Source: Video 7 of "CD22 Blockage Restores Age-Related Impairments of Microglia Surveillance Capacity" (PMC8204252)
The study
The authors image microglia, the immune cells of the brain, by two-photon microscopy in acute brain slices from CX3CR1-GFP reporter mice. They measure process motility, surveilled area and cell area, and ask how age and a CD22-blocking antibody affect them.

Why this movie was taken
It is one of the test recordings made with known compounds to evaluate the imaging assay; no CD22 antibody is mentioned for it. Cytochalasin B, an actin polymerization inhibitor, is washed in at 1 µM during imaging; an on-screen label names the drug. Microglia express GFP (shown in white on black). Single panel. By the general methods, slices are 300 µm thick, the region is hippocampal CA1, cells lie more than 80 µm deep, and each frame is a maximum projection of a stack about 60 µm deep. The printed clock runs from 0 to 84 min over 29 frames, so about 3 min apart. Scale bar 20 µm. Mouse age is not stated for this movie.

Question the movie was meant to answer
What do microglia and their processes do before and during exposure to cytochalasin B?

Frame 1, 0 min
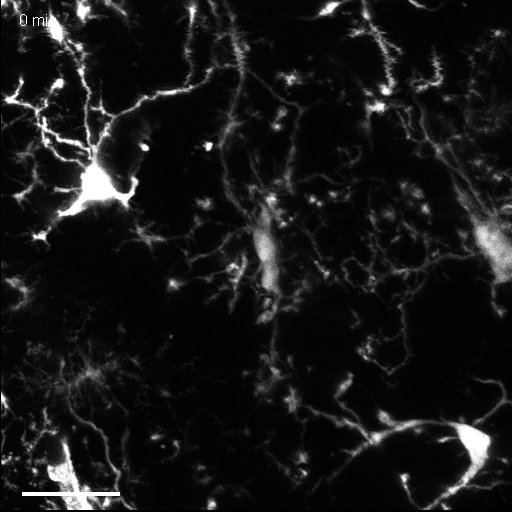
Microglia, the resident immune cells of the brain, are surveying hippocampal tissue here. Each cell holds a fairly fixed soma and samples the surrounding neurons, synapses and vessels by extending and retracting its branches. Because the CX3CR1 reporter fills the cytoplasm with GFP, it shows cell shape but not actin itself; the unlabelled neuropil stays dark.

From other work, microglial filopodia are actin-rich, while thicker processes contain both actin and microtubules, which give them a stable backbone (PMC13137944). Cytochalasin B interferes with monomer addition at the barbed ends of actin filaments (PMC10452583), so the experiment asks which movements and shapes need continued filament assembly.

No drug label is present yet, so this is the starting state. The cells are ramified: several somata, some compact and some elongated, send out long branching processes into largely separate territories. The process below the brightest soma ends in a star-shaped tip with filopodia, the kind of structure that probes tissue, and a neighbouring cell spreads a similar fringed tip toward it. The comb-like jaggedness of branches near the top is probably scan jitter rather than filopodia. Other tips are bulbous, and some of the isolated bright spots are probably ends of processes whose shafts are too thin or deep to see. The thick stubs on the brightest soma could reflect mild slicing stress. One frame cannot show motility.

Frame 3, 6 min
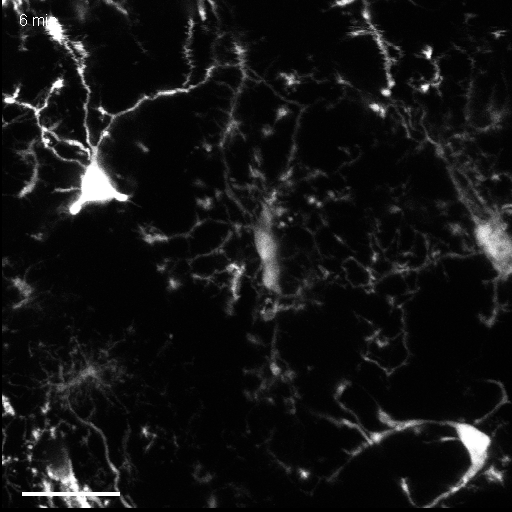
The microglia survey without any drug label showing: branch tips remodel within minutes while somata hold their positions. In each 3 min step, branches newly occupy about a quarter of the area they cover and vacate about as much. This is the baseline, so these movements should not be credited to cytochalasin B. The two thick stubs on the brightest cell shorten into rounded knobs, one losing its hooked end by 3 min. A neighbouring cell draws the spread filopodia of the process facing this soma into a compact tuft, probably as actin filaments turn over and thin protrusions collapse or bundle.

Larger structures change too. A very bright, thick process at the lower-left margin shortens by about 6 µm by 6 min, and the brightest cell's thick side branch starts to dim. The star-shaped tip below the brightest soma and nearby isolated spots also fade, while other pieces of branch appear elsewhere. Some of this may be structures leaving or entering the imaged depth, so not every loss is a true retraction.

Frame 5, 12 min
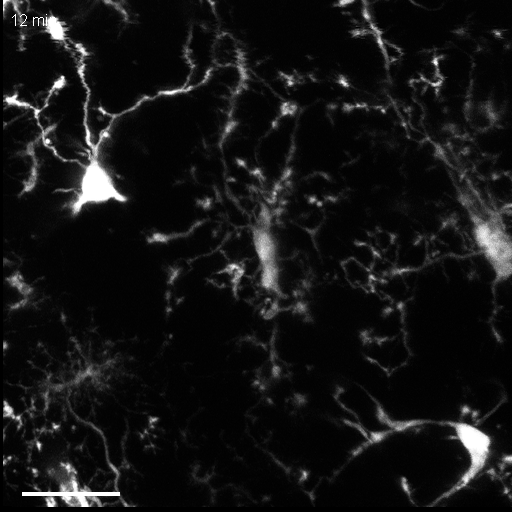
Without any drug label yet, the microglia survey vigorously, adding branches in some places and losing them in others while somata hold still. The cell at the right margin appears to drive a bulbous tip toward the central cell; it leaves a beaded shaft and covers roughly 6–7 µm in 6 min, about 1 µm/min. Such advance probably depends on actin assembly at the tip, giving a useful baseline for cytochalasin B.

The central cell also extends upward: two separate spots become one process by 9 min, then a rounded tip on a thin curved shaft. This supports my guess that some isolated spots are process ends.

Loss occurs alongside growth. The brightest cell's thick side branch, about 11 µm long at 3 min, is reduced to a blurred remnant near the soma by 9 min and a short stub by 12 min. A bright branch descending toward the right-margin cell shortens from its tip, losing about 5 µm between 9 and 12 min. Rapid retraction could do this, but the blurred remnants suggest that some bright branches are also leaving the imaged depth. The curled process of the lower cell fades in a similar way.

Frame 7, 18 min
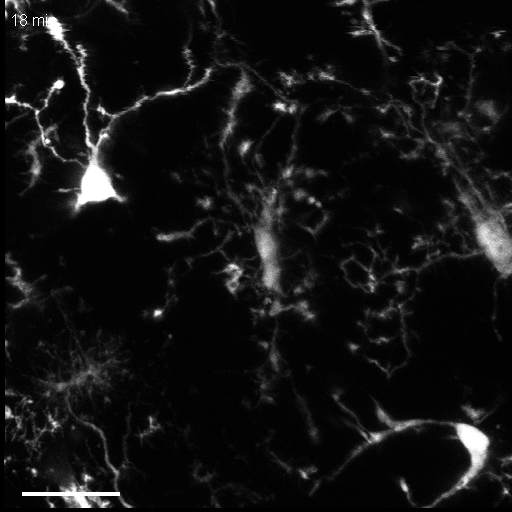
The microglia are still surveying without a drug label, and neighbouring branches of the same cell behave independently. The cell at the right margin grows new side branches from its upper process, barely hinted at by 15 min and clear with swollen ends by 18 min. One of its neighbouring tips moves only about 3 µm toward the central cell, while the beaded stretch seen at 12 min fades to a thin thread. Advance is therefore intermittent, probably reflecting local switching between actin assembly and withdrawal.

The central cell appears to send a lower process roughly 8 µm farther toward the lower cell, although some of that length may have risen into the imaged depth. Meanwhile its thick-tipped side process draws back by 1–2 µm, and a lower side branch gathers into a compact bulb. Such rounding occurs before any labelled drug exposure, so bulbous tips alone cannot be taken as a sign of cytochalasin B.

Somata stay in place, but not every main branch does. The bright branch descending toward the right-margin cell shortens further, to about 5 µm, and the long branch rising on the left of the central cell loses much of its upper end. Both losses, by withdrawal or depth shift, come before the drug.

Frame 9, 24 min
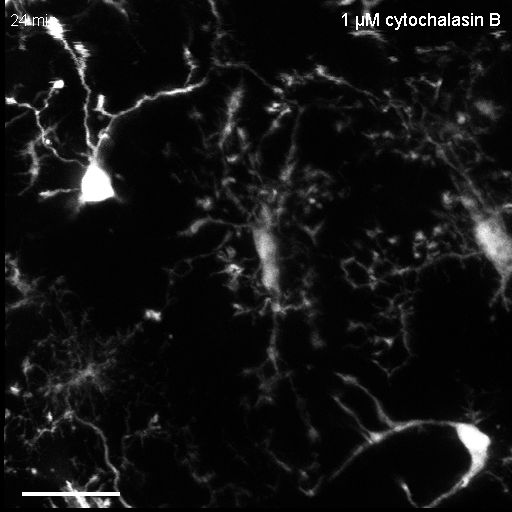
The microglia still extend and withdraw branches at the baseline pace although the cytochalasin B label appeared at 21 min: about a quarter of the branch area is still exchanged every 3 min. The drug has probably not yet reached a full effect: it must fill the bath and diffuse more than 80 µm into tissue, so label time is not the time of action at the cells.

The lower-right cell drives a process outward from its short side stub, about 3 µm by 21 min and another 4 µm by 24 min, roughly the baseline speed. It follows a thin thread that has run from this stub since the start, so part of the advance is probably cytoplasm filling a slender existing protrusion. The brightest cell lengthens a side process from its soma from about 6 to 9 µm, with a swollen tip, and sprouts a short club from the base of an upper branch. Its basal knobs become blurred streaks, which suggests they are leaving the imaged depth more than retracting.

The central cell draws its thick-tipped side process back about 5 µm, mostly after 21 min, leaving a thin thread ahead of the swelling. Its upper-left process is shorter and more broken, though depth shifts could contribute. Actin loss might favour such withdrawal, but similar retractions occurred before the label, so this is not yet a drug effect.

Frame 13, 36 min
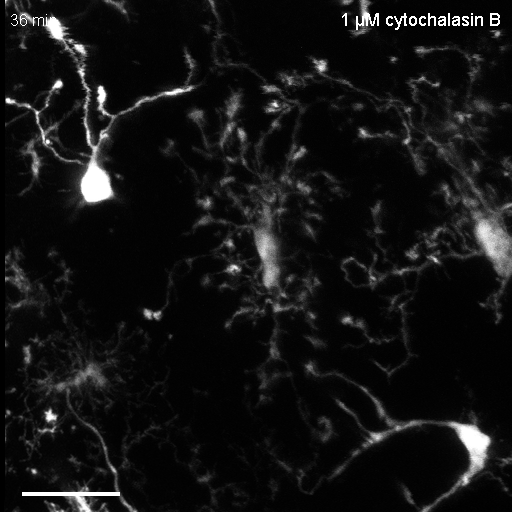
Fifteen minutes after the drug label appeared, the microglia have slowed without stopping. Through 24 min they exchanged about a quarter of their branch area every 3 min; from 30 to 36 min they exchange about a sixth. Gains and losses fall together, so the cells keep their covered area while turning it over more slowly. Reduced filament assembly would slow the growth of new protrusions, and the timing fits drug arrival, though this movie does not report actin.

Some protrusion continues. The lower-right cell pushes its process toward the central cell by about 6 µm, mostly by 30 min; the tip then nearly stalls and ends in a small swelling. The brightest cell enlarges the club on its upper branch, while the side process from its soma dims abruptly by 30 min, leaving a faint fragment in place, so a depth shift is as likely as withdrawal.

Processes ending in a swelling on a thin shaft are now easier to find. The central cell shows two toward the brightest cell, whose shafts emerge while their tips barely move, so a depth shift could explain them as well as growth. The right-margin cell has similar ends, and the central cell's lower process curls into a hook. Stalling and rounded tips occurred before the drug too, so the field-wide slowing is the stronger sign. Somata and the lower-left cell's fine arbor persist.

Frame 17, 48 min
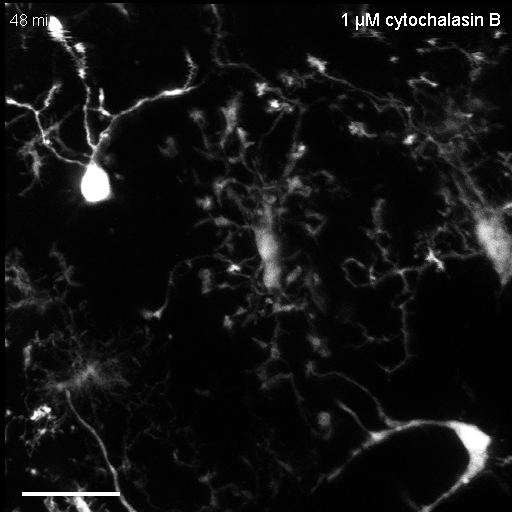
Twenty-seven minutes after the label appeared, the microglia mostly reshape tips in place rather than sending them far into the tissue. They now exchange about 15–16% of their branch area every 3 min, so the slower pace holds, and gains still match losses. The lower-right cell's process toward the central cell, which had advanced about 6 µm over the previous interval, now stays put. The central cell's hooked lower process closes into a compact bulb by about 39–42 min and stays there, and a swelling beside its soma enlarges.

Growth and loss are both local. The right-margin cell enlarges a bright tuft on its lower branch and spreads a star-shaped tip toward the central cell. Its bulb-ended lower branch loses the bulb by about 45–48 min, through withdrawal or a depth shift, but keeps a thin shaft. The brightest cell's club-shaped side branch slims, mostly after 42 min.

Interference with barbed-end growth would limit the push on tips, so slowing with stalled, rounded ends fits cytochalasin B better than isolated pauses would. Inhibition is incomplete or selective, since tips still change shape and fine branches survive. The main branches now in view persist, probably supported by microtubules.

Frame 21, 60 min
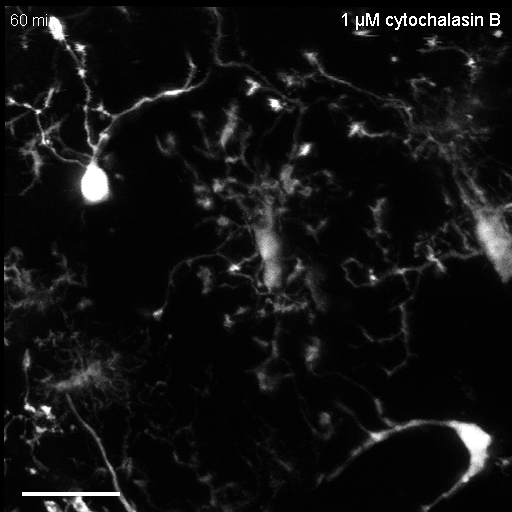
Thirty-nine minutes after the label appeared, the microglia keep a slow, balanced turnover: about 15% of their branch area is gained and about 15% lost every 3 min. The clearest local loss is in the lower-right cell. Its process toward the central cell, stalled over the last interval, thins to a faint thread, leaving a thick stub about 5–6 µm long near its base; a neighbouring branch thins as well. Cytoplasm probably drains back toward the parent process and leaves a thin tether, although a depth shift could dim the distal part.

The central cell gathers a swelling at the base of its upper processes by 54 min, and the end beside it becomes a compact knob. The brightest cell's short side stub shrinks by about 57 min.

Reduced actin support at tips would fit this pattern of slow reshaping, but similar withdrawals preceded the drug. Inhibition still looks partial: a star-shaped tip between the central and right-margin cells keeps pointed protrusions, and another tip shifts about 2 µm toward the brightest cell while becoming forked. Somata, the main branches in view and the lower-left fine arbor persist.

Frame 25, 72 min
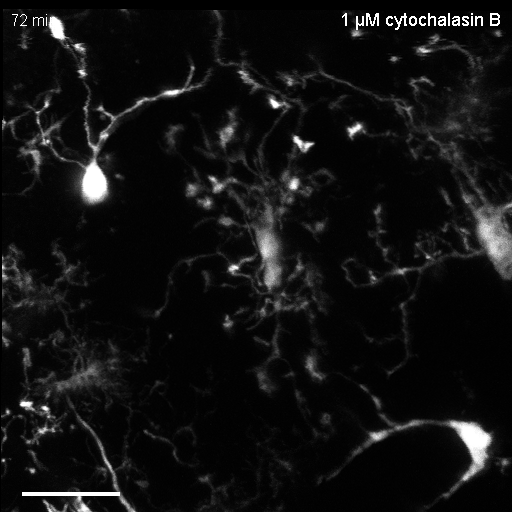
Fifty-one minutes after the label appeared, the microglia are still remodelling, but slowly and mostly within reach they already hold: about 14% of their branch area is gained and lost every 3 min. The central cell condenses the broad swelling above its soma into a compact bulb by 69–72 min. A nearby tip instead opens from a knob into a ring-like shape by 66 min, then a three-pointed form. Tips can therefore still re-form points, so actin assembly is probably slowed or biased rather than abolished.

Losses continue: the right-margin cell's long upper branch loses its end swelling and its tuft nearer the soma dims, while the star-shaped tip facing the central cell becomes more compact. The lower-right cell all but loses one branch but thickens its stub again along the faint thread, by about 4 µm already by 63–66 min; by 72 min the refilled stretch is beaded, with a new swelling nearer the base. That partly reverses the earlier loss and suggests cytoplasm moving both ways along a surviving tether, though a depth shift could contribute.

A thin shaft emerging above the central cell may likewise have risen into view. Somata and the main branches in view persist, so the cells show no general collapse.

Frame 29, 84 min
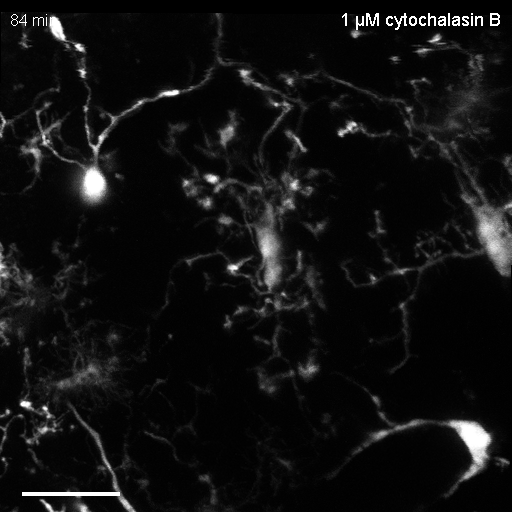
Sixty-three minutes after the label appeared, the microglia still remodel their tips, but mostly within a few micrometres, without the longer advances seen at baseline. Over this interval they exchange about 14% of their branch area per 3 min on average, against about 24% before the label, with gains matching losses. The brightest cell loses a side branch of about 5 µm from its long upper process: it thins from 78 min and is almost gone by 84 min, fading along its length. Its soma also becomes a smaller oval with a hazy edge, so this cell is probably leaving the imaged depth.

Near the central cell, the three-pointed tip loses its arms and becomes a slim rod by 81 min. A bulb beside the central cell's lower process does the opposite, rounding at 78 min and then opening into a broad tuft. The compact tip facing the central cell also spreads again, reaching about 2 µm farther. Tips can therefore still protrude, so any actin block is incomplete.

Somata and most main branches persist. The sequence fits slower turnover and reduced long-range extension. With only 21 min of baseline and no untreated cells in this recording, slice ageing remains possible; depth drift could explain losses in the brightest cell, but less easily a slowing shared by several cells.

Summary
Microglia survey brain tissue by extending and withdrawing branches around a nearly stationary soma. From other work, filopodia are actin-rich, and microtubules give the thicker processes a stable backbone (PMC13137944). From 0 to 18 min, before any label, branches newly occupied about 24% of their covered area every 3 min and vacated as much. Tips advanced at up to about 1 µm/min while others retracted or rounded. Several bright branches were already lost before the label: the brightest cell's thick side branch by 12 min, most of a branch descending toward the right-margin cell by 18 min, and the top of the central cell's upper-left branch by about 21 min. Blurred remnants suggest that depth drift contributed.

The cytochalasin B label appeared at 21 min. Turnover stayed at baseline through 24 min, then fell to about 17% by 30–36 min and about 14% by 63–84 min. Gains and losses fell together, so covered area hardly changed. The lower-right cell advanced a process through about 30 min, then stalled. Later remodelling was mostly local, although tips could still spread or form points. Somata, most later main branches and the lower-left fine arbor persisted.

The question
Before the label, microglia surveyed actively, with both long advances and retractions (0–18 min). During exposure they slowed without freezing or collapsing: within 6–15 min of the label the exchange of branch area dropped by nearly a third, and later by about two fifths. The area visited in 21 min fell from 2.1 to about 1.6 times the starting area. Long advances became rare, and tips stalled or rounded.

This fits incomplete inhibition of actin-dependent extension, but does not prove it. The study's untreated recordings (Videos 4 and 9) keep a flat turnover, but last only 21–27 min. In its NBQX recording, losses exceed gains and the branch area shrinks, unlike here. Thus neither a steady baseline nor simple de-ramification matches this movie. Bulbous tips and retraction began before the drug, drug arrival in the tissue is unknown, and there is no matched vehicle or washout. Slice microglia also change over hours (PMC11208608). Cytochalasin B also affects glucose transport (PMC10452583), but slice microglia kept surveying through an hour without glucose (PMC7096448), so this is a weaker explanation.

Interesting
1. The lower-right cell has a thin thread running from its stub from the first frames. Its process fills along that course at 24–30 min, thins by 60 min, and its stub refills by 63–66 min before becoming beaded. A lasting, perhaps microtubule-containing, core may guide cytoplasm outward and back. Confidence is low to moderate, because a depth shift could mimic this. Imaging microtubule and actin reporters in full z-stacks would test it.

2. A right-margin cell branch forms a loop about 5–6 µm across that is visible from 0 to 60 min and open by 84 min, while nearby tips remodel. It may encircle an unlabelled structure, with adhesion stabilising it. The loop's persistence is fairly clear; its contact is a guess, and overlapping branches could look similar. Labelling neurons and vessels, or correlative electron microscopy, would test it.

3. Motility and shape come apart: turnover falls within a few frames of 24 min while covered area stays nearly constant, and the central, right-margin, lower-right and lower-left cells all slow. Motility may need continued actin assembly while existing arbors do not. Confidence in the slowing is fairly high, in its cause moderate. The brightest cell is a poor guide, because its simplification is probably partly depth drift. Vehicle controls of the same length, washout and a second actin inhibitor that spares glucose transport would test it.

